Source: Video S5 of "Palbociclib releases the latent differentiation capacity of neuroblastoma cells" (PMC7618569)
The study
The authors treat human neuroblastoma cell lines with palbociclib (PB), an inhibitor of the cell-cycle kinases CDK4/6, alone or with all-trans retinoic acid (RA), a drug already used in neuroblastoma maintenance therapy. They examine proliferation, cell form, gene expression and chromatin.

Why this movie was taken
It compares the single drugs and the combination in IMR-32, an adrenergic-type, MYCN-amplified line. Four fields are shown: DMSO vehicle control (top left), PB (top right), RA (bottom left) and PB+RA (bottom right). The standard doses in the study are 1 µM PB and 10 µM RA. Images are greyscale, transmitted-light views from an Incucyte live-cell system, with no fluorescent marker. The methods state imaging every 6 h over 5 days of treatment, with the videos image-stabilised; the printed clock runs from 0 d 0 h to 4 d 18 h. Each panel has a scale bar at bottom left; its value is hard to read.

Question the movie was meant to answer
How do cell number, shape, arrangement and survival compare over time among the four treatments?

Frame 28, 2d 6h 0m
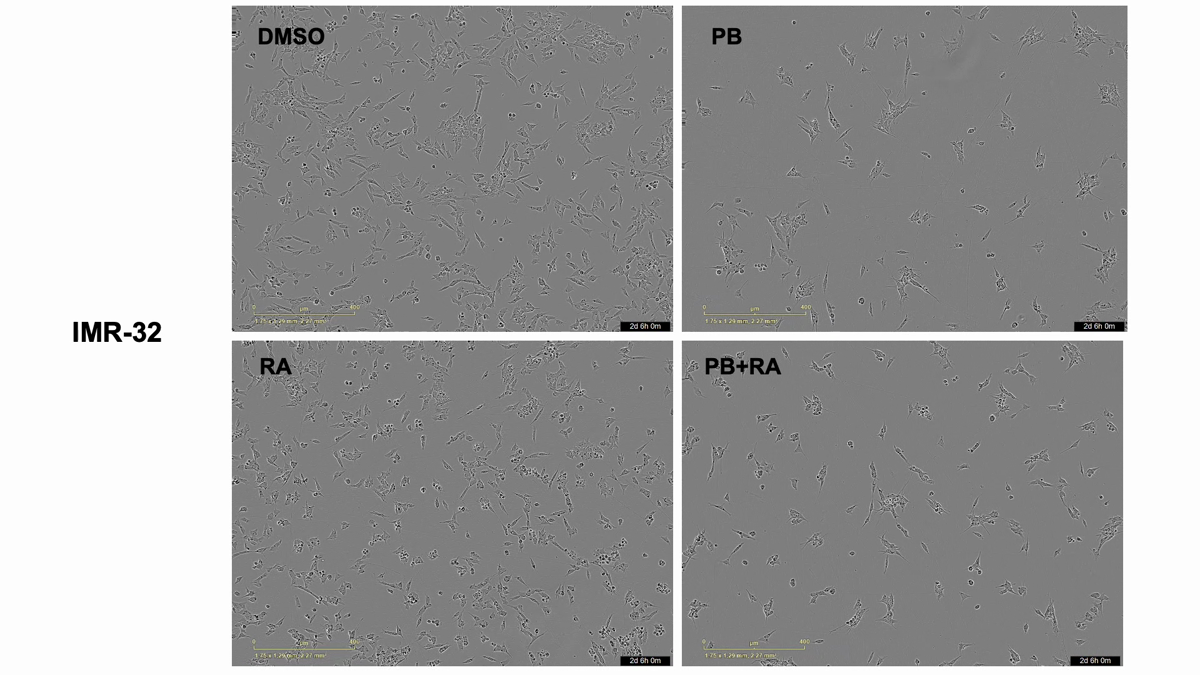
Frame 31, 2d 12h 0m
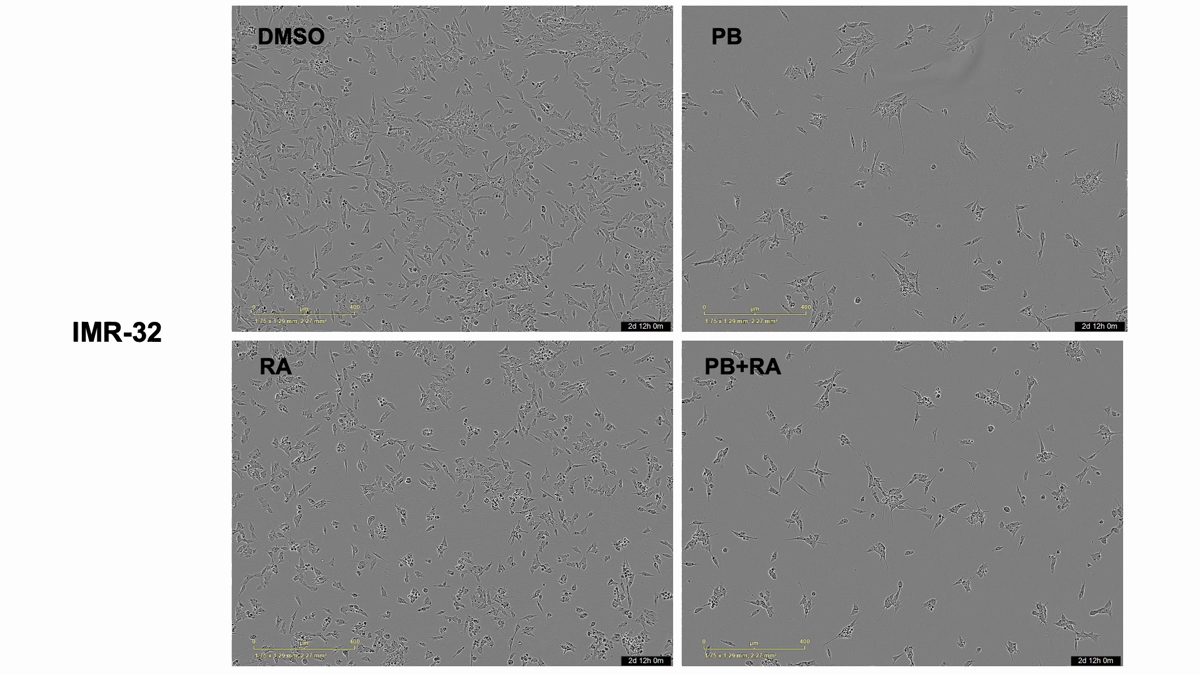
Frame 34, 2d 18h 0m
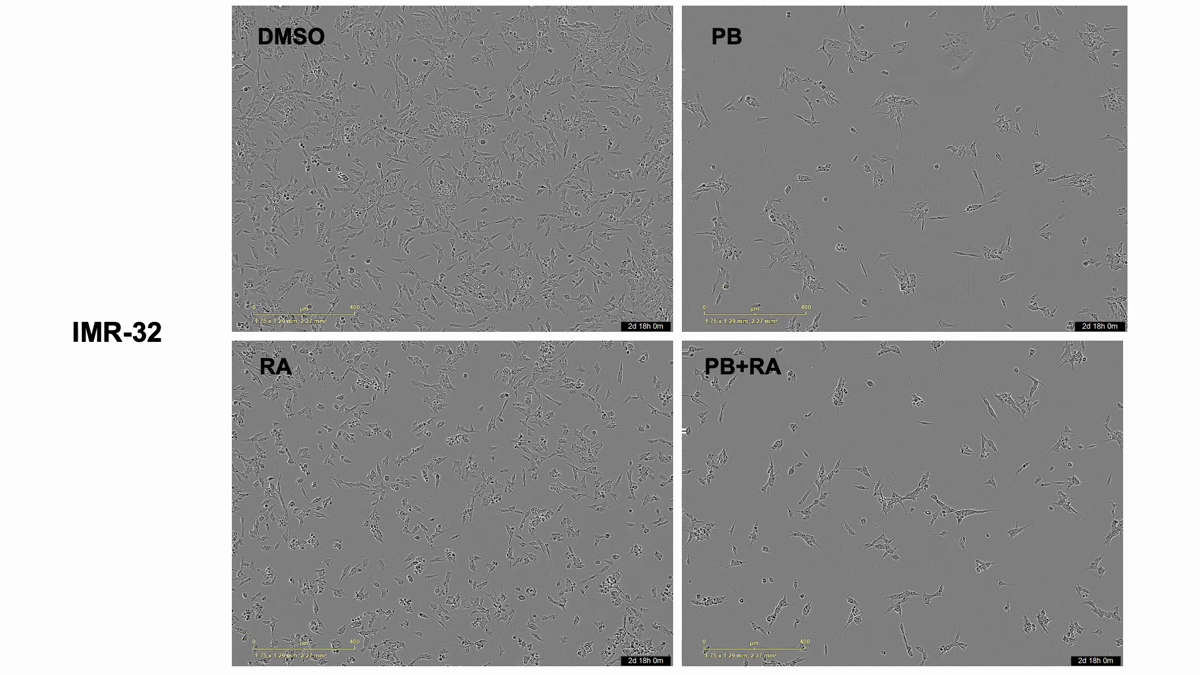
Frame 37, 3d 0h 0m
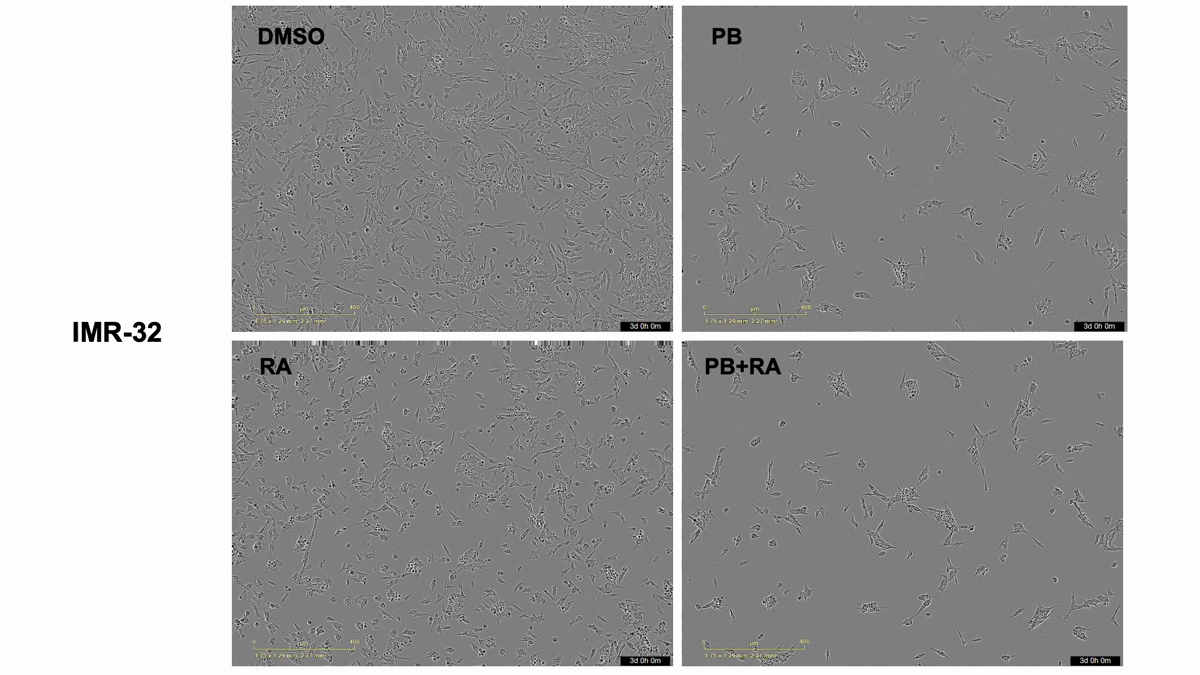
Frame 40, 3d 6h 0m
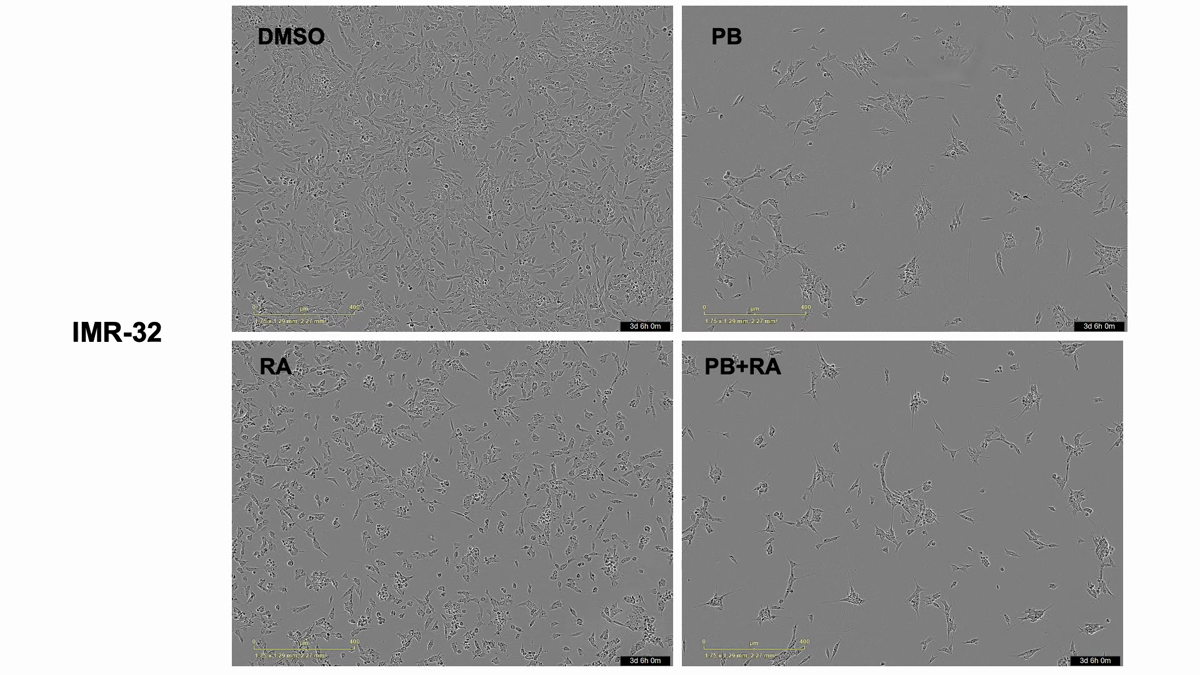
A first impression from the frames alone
The combination gives a tissue form neither drug gives alone: tight cell-body islands with radiating fine processes. Seen: PB+RA cells gather into discrete compact islands, many bristling with fine straight processes up to about 100 µm. PB cells keep looser spindle-rich meshes and spiky clusters. RA cells form round-cell clumps with few processes. Established: retinoid and cell-cycle exit can each favour neuroblastoma differentiation, and cells of sympathetic lineage aggregate into ganglion-like groups. Inference: RA may shift arrested cells from substrate grip toward cell-cell grip, so the island could be a ganglion-like sorting state rather than just sparse arrested cells. PB+RA began at about twice the PB density, but by about 2 d 18 h the two covered nearly the same area and still looked different. Density alone is therefore a weak explanation.

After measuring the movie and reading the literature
Drug pair clumps neuroblastoma cells; palbociclib alone can too
IMR-32 neuroblastoma cells given palbociclib plus retinoic acid gather into compact clumps bristling with fine processes, but the paper already notes the clumping, and palbociclib alone makes larger clumps of the same kind in another of its movies.

The claim that the islands are unique to the drug pair fails, in the one other IMR-32 movie able to test it (1 of 1). Video S2 shows palbociclib alone, from a starting cover of 0.14, building larger islands with radiating processes by days 4 to 5. Of its eight largest cores at 4 d 18 h about four are rounded mounds and about seven are bristled, by eye. This meets the first reader's own refutation test.

What the reader saw in Video S5 is real. Combination-treated IMR-32 cells begin scattered, form short chains by about 2 d 6 h, and by 3 d 18 h to 4 d 18 h sit in discrete clumps with straight fine processes. Palbociclib alone in that movie gives looser, spindle-rich meshes, with none of its eight largest cores a rounded mound; retinoic acid alone goes on filling the dish.

The density account is right: cover was 0.19 in the combination and 0.09 in palbociclib at the start, and 0.18 in both at 2 d 18 h. The matched-time shape is less clear. Compact share is 0.16 and 0.15; round cores are 11 of 21 against 4 of 20 at one threshold and 5 of 15 against 3 of 10 at another. Palbociclib in S2 scores similarly without retinoic acid (8 of 17; 5 of 12). Dense-core area changes its order with image processing, so I dropped it as evidence for an added retinoic acid effect.

In the late frames viewed, SK-N-BE(2)C makes star-like hubs and SH-SY5Y no islands, one movie each. I claim the form for IMR-32 only.

The paper reports it. The text gives neurite outgrowth and clustering with palbociclib alone; Figure 1I shows spheres joined by TUBB3-positive processes at 11 days; the Figure S4C legend notes increased clustering and reduced adherence with the combination. Figure S1B measures neurites for palbociclib but has no combination arm. The nearest other paper opened, PMC12676116, describes neurite-linked IMR-32 clusters and unattached neurospheres in the combination at 10 days, with lower fibronectin RNA.

Seen: the form, its order of events and a palbociclib-alone counterpart. Inferred: palbociclib is the main driver and retinoic acid may add clustering and loosening. Untested: any shift from substrate to cell-cell grip, since no adhesion molecule was stained or blocked, and viability, since cover falls from 0.22 to 0.16, which compaction or cell loss could give. Each arm is one field at unequal starting density. What is left is a modest question of timing at matched density.

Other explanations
1. A combination-only tissue state (first reader's title): about 5%. For: S5 PB and PB+RA look different at 4 d 18 h. Against: PB alone in S2 makes equally compact bristled islands, which meets the reader's own refuter.
2. Starting density and local cell supply explain most of PB versus PB+RA within S5: about 20%. For: islands form in S2 PB (start 0.137) but not in S5 PB (0.093); PB+RA started at 0.193; compact share is equal at matched cover (0.15 and 0.16). Against: round-core counts at that time favour PB+RA at the lower threshold (11/21 against 4/20, raw), less so at the higher (5/15 against 3/10); S4C repeats the contrast, n=3.
3. Islands mostly dead or detaching: about 10%. For: PB+RA cover falls from 0.221 at 1 d 6 h to 0.160, and the legend reports reduced adherence. Against: islands persist and merge over 6 h steps with processes, followed in one strip of the field only; some nuclei in S4E take up EdU. No viability stain.
4. Image artefact: about 2%. Clocks and scale bars agree in frames compared; islands move and merge coherently.

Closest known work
NEAREST, beside the source itself: PMC12676116 (opened; 2024/2025, same drug pair and lines, cites the source's videos). IMR-32 in PB+RA for 10 days forms 'large clusters of differentiating cells connected by extensive networks of neurites', called unattached neurospheres, with significantly lower FN1; SK-N-BE(2)C and SH-SY5Y also give flat cells. Same form, and the same direction as the reader's substrate-grip idea; differs in time and has no adhesion test. I could not view its Figure 2A.
PMC7618569 (source, opened): same cells, drugs and effect; clustering named, not measured.
What is left as new: only the 0-5 day timing and relative size of islands at matched density, unproven here.
PMC12553970 (opened by keyword): CDK4/6 inhibitor class effect in SK-N-BE(2)C and SH-EP; no IMR-32 hits.
PMC12318081 (opened by keyword): other CDK inhibitors plus RA, other lines; abemaciclib gave flat stromal-like cells.
PMC4448751 (abstract only): enteric neurons aggregate with N-cadherin and NCAM; analogy only.
PMC10409706 (abstract only): SH-SY5Y GSKIP knockouts aggregate and grow slower.

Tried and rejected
Low texture thresholds merge cells into sheets. Opening plus circularity under-scores S2's obvious islands because neighbours join the mask. High-texture core area seemed to favour PB+RA, but rerun with matched sampling and with contrast normalisation the PB/PB+RA order at 4 d 18 h changes with processing (13.8 against 8.3%, or 3.9 against 4.8%); dropped as evidence for an RA effect. The larger S2 PB core diameter survives both (157 raw, 138 normalised, against 113 and 99 µm in PB+RA). Automated process count not made: lines are at the movie's resolution limit. Five searches found no further paper on PB-plus-RA island form.

